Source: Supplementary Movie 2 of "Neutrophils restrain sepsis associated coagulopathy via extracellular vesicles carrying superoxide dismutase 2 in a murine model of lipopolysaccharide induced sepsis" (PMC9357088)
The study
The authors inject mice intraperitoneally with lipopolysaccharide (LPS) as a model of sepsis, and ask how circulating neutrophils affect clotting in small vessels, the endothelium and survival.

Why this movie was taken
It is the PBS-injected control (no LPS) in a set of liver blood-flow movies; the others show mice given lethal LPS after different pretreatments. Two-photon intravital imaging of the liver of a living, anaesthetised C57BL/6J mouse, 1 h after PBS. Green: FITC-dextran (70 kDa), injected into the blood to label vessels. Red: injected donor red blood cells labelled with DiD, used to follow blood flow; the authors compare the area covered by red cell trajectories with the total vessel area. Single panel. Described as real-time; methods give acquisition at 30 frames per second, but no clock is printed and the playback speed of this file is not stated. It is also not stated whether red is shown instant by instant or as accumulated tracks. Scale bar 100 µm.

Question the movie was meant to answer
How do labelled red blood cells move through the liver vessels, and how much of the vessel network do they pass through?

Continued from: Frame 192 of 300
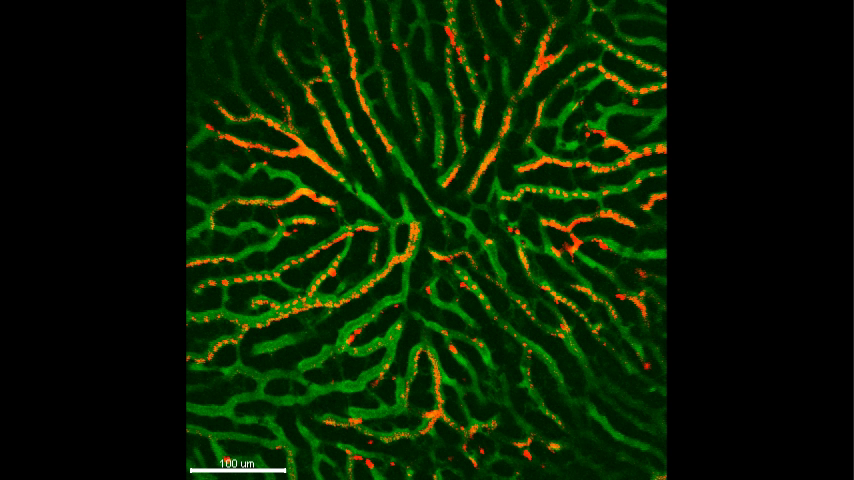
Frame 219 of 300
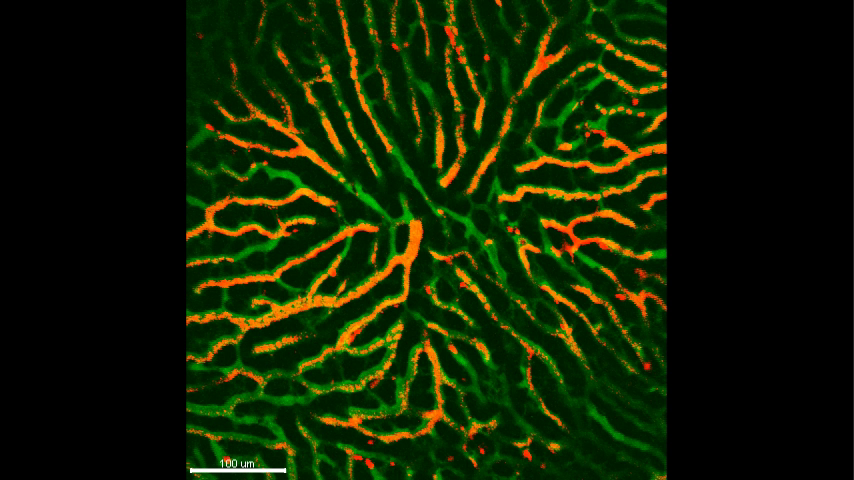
Adding up more donor red cells reveals that this control liver sends blood through most of the sinusoids in view. The trails stay unchanged at first, then fill in abruptly while dextran looks the same, so the gain almost certainly reflects a longer accumulation period, not faster flow. Beads merge into continuous trails because successive cells cross the same channel at different positions.

The short, isolated-looking sinusoid now has a trail, confirming that its earlier absence was a sampling limit. More tellingly, a trail leaves the small hub loop, runs beside the retained group below and left of the hub and continues beyond it. Retained cells therefore narrow that route without closing it.

Dextran-filled gaps remain in channels crossing the hub, thin cross-connections and the lower-right periphery. These could receive few red cells, carry them too fast to register or leave the focal plane; absence of a trail still does not show clotting. Trails give no new evidence on direction.

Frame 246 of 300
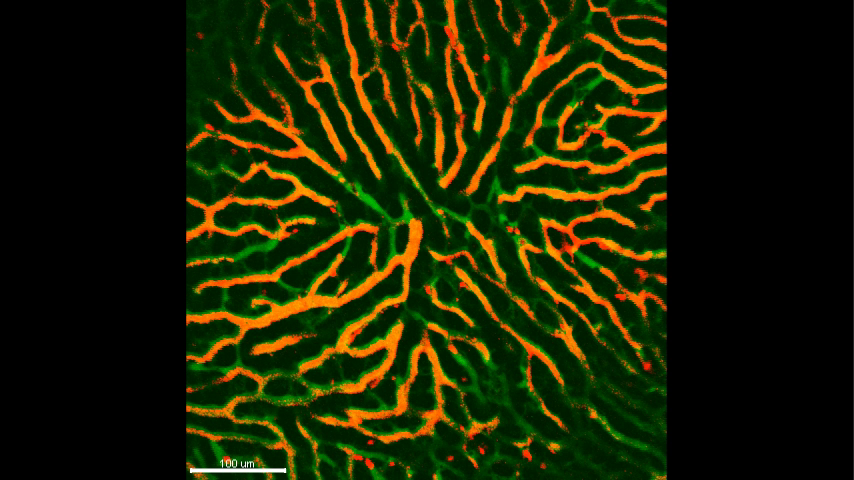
Roughly four fifths of the in-plane sinusoidal network, by length, has now carried donor red cells in this control liver. The trails hold unchanged until a single step at the current frame while dextran looks the same, so this is again a longer accumulation, not a change in flow; it matches the cells seen up to about frame 97. Much of the gain is beads fusing within sinusoids already marked, but real routes are added too: a channel below and right of the hub, a thin trail along one crossing it, a curved sinusoid to the left and several at the lower left. Their earlier gaps reflected infrequent donor cells, not closure.

Trails now trace the upper-right loops, so these carried red cells before their later dimming; because this tally ends earlier, it cannot explain that dimming.

A few gaps remain, including short segments at the hub and the dextran-bright stretch beyond the retained cluster to its right. Plasma fills them but few red cells entered in this period. The branch left of the hub with the lodged cell is unmarked along its inner part too: few donor cells entered it even before it stalled. Individual trails do not show direction.

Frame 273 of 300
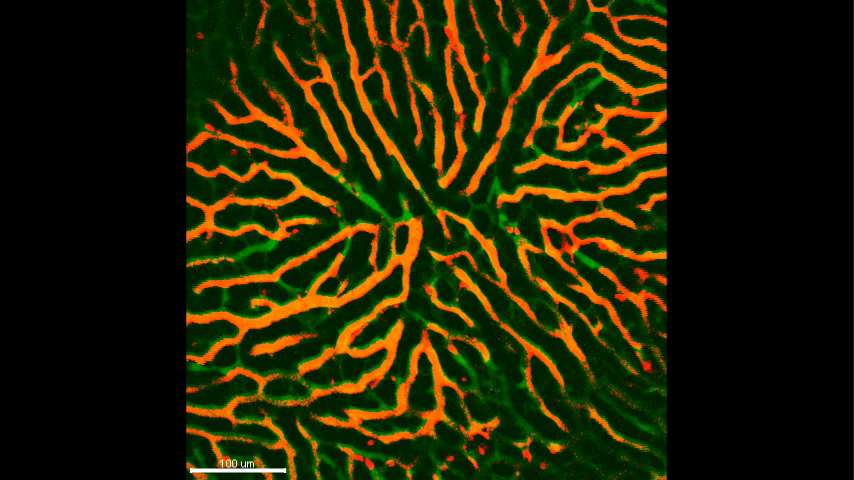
Donor red cells turn out to use even the less-travelled links of this control network. The trails stay the same until one step at the current frame, with dextran unchanged, so accumulation has again lengthened; it now includes practically every cell seen in the moving part, and marks about 82 to 90% of the network's length. The second arm of the small hub loop is now marked, completing the loop, as are the diagonal channel crossing the hub, a winding sinusoid reaching the left periphery and a stretch at the lower right. Most trails already present gain little, so the remaining additions are mainly infrequently used routes.

The persistent gaps are more informative. Three are unusually dextran-bright and lie near retained DiD signal, but they are not alike. The one farther left, whose outer end stays beaded, is the branch where an unlabelled cell lodged and the blood column almost stopped, so its gap partly reflects real near-stasis. In the other two, up and left of the hub and beyond the retained cluster on the right, dextran stayed bright and steady throughout the moving part, without the flicker of passing cells. Probably they are side stretches filled with nearly still, cell-poor plasma; retained cells or branch geometry could keep red cells out. Neither finding identifies a clot.

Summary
Sinusoids carry plasma (FITC-dextran) and red cells between hepatocyte plates. Donor cells, a sparse DiD-labelled sample, show where red cells travel. In frames 1–191 DiD is shown instant by instant. Moving cells travel away from the hub, commonly 50–80 µm per displayed frame, on every side, with no comparable inward movement; the hub is therefore on the inflow side, most likely a portal inlet. Other DiD signals stay fixed while cells pass several of them.

Flow is not uniform. An unlabelled cell probably blocks a lower-left sinusoid for about frames 48–67, then releases. Another lodges at a bend left of the hub around frame 71 and slips into its branch near frame 107; from frame 109 the blood column there creeps only about 13 µm in 80 frames.

From frame 192 four still images show accumulated trails (192, 219, 246, 273). They tally cells from about frames 1–12, 1–33, 1–97 and the whole moving part, so the growth reflects longer sampling, not rising flow.

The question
Donor red cells move outward, singly or in small groups, mostly without stopping, and pass through most of the dextran-filled network in view. Trails cover roughly 40, 65, 80 and 85% of its length in the four stills (about 20, 40, 57 and 66% of its area). These figures depend on how vessels are outlined, and fixed DiD adds about 4% of area. The movie answers coverage and direction well. Speed needs an assumption: trail beads lie 7–11 µm apart, so at the stated 30 images per second cells would move at about 0.2–0.35 mm/s, near the 0.39 mm/s reported for rat sinusoids before sepsis (PMC1550823). The moving part then shows about one recorded image in eight and spans roughly 50–60 s, so it would run faster than life if played at 30 frames per second. One control animal cannot show what LPS changes.

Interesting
1. Donor cells or remnants are retained even without LPS, and retention grows: a newcomer joins the pair below and left of the hub near frame 104 and stays, another spot is added around frame 165, and the total area of standing DiD rises about 30% after frame 80 while standing spots keep their brightness. The companion lethal-LPS movie also has fixed DiD spots. Kupffer-cell capture of labelling-damaged cells is plausible; retention is certain, its cause is not. F4/80 or CLEC4F labelling, Kupffer-cell depletion and gently handled donor cells would test this.

2. One control sinusoid nearly stops while its neighbours flow normally. Confidence is high for near-stasis, moderate for an unlabelled cell as the cause and low for its identity; no clot marker is present. In rats before sepsis almost no sinusoids were unperfused (PMC1550823), so such events may be short-lived or easily missed. Ly6G, platelet and fibrin labelling, longer recording and neutrophil depletion would identify the plug and set a baseline for LPS.

3. Two dextran-bright stretches near retained cells stay steady and almost free of trails. They probably hold nearly still, cell-poor plasma, which would lower oxygen delivery to hepatocytes there. Confidence is high for few passing cells, moderate for stagnation. A second plasma tracer given during imaging, imaging in depth and an oxygen probe would test it.

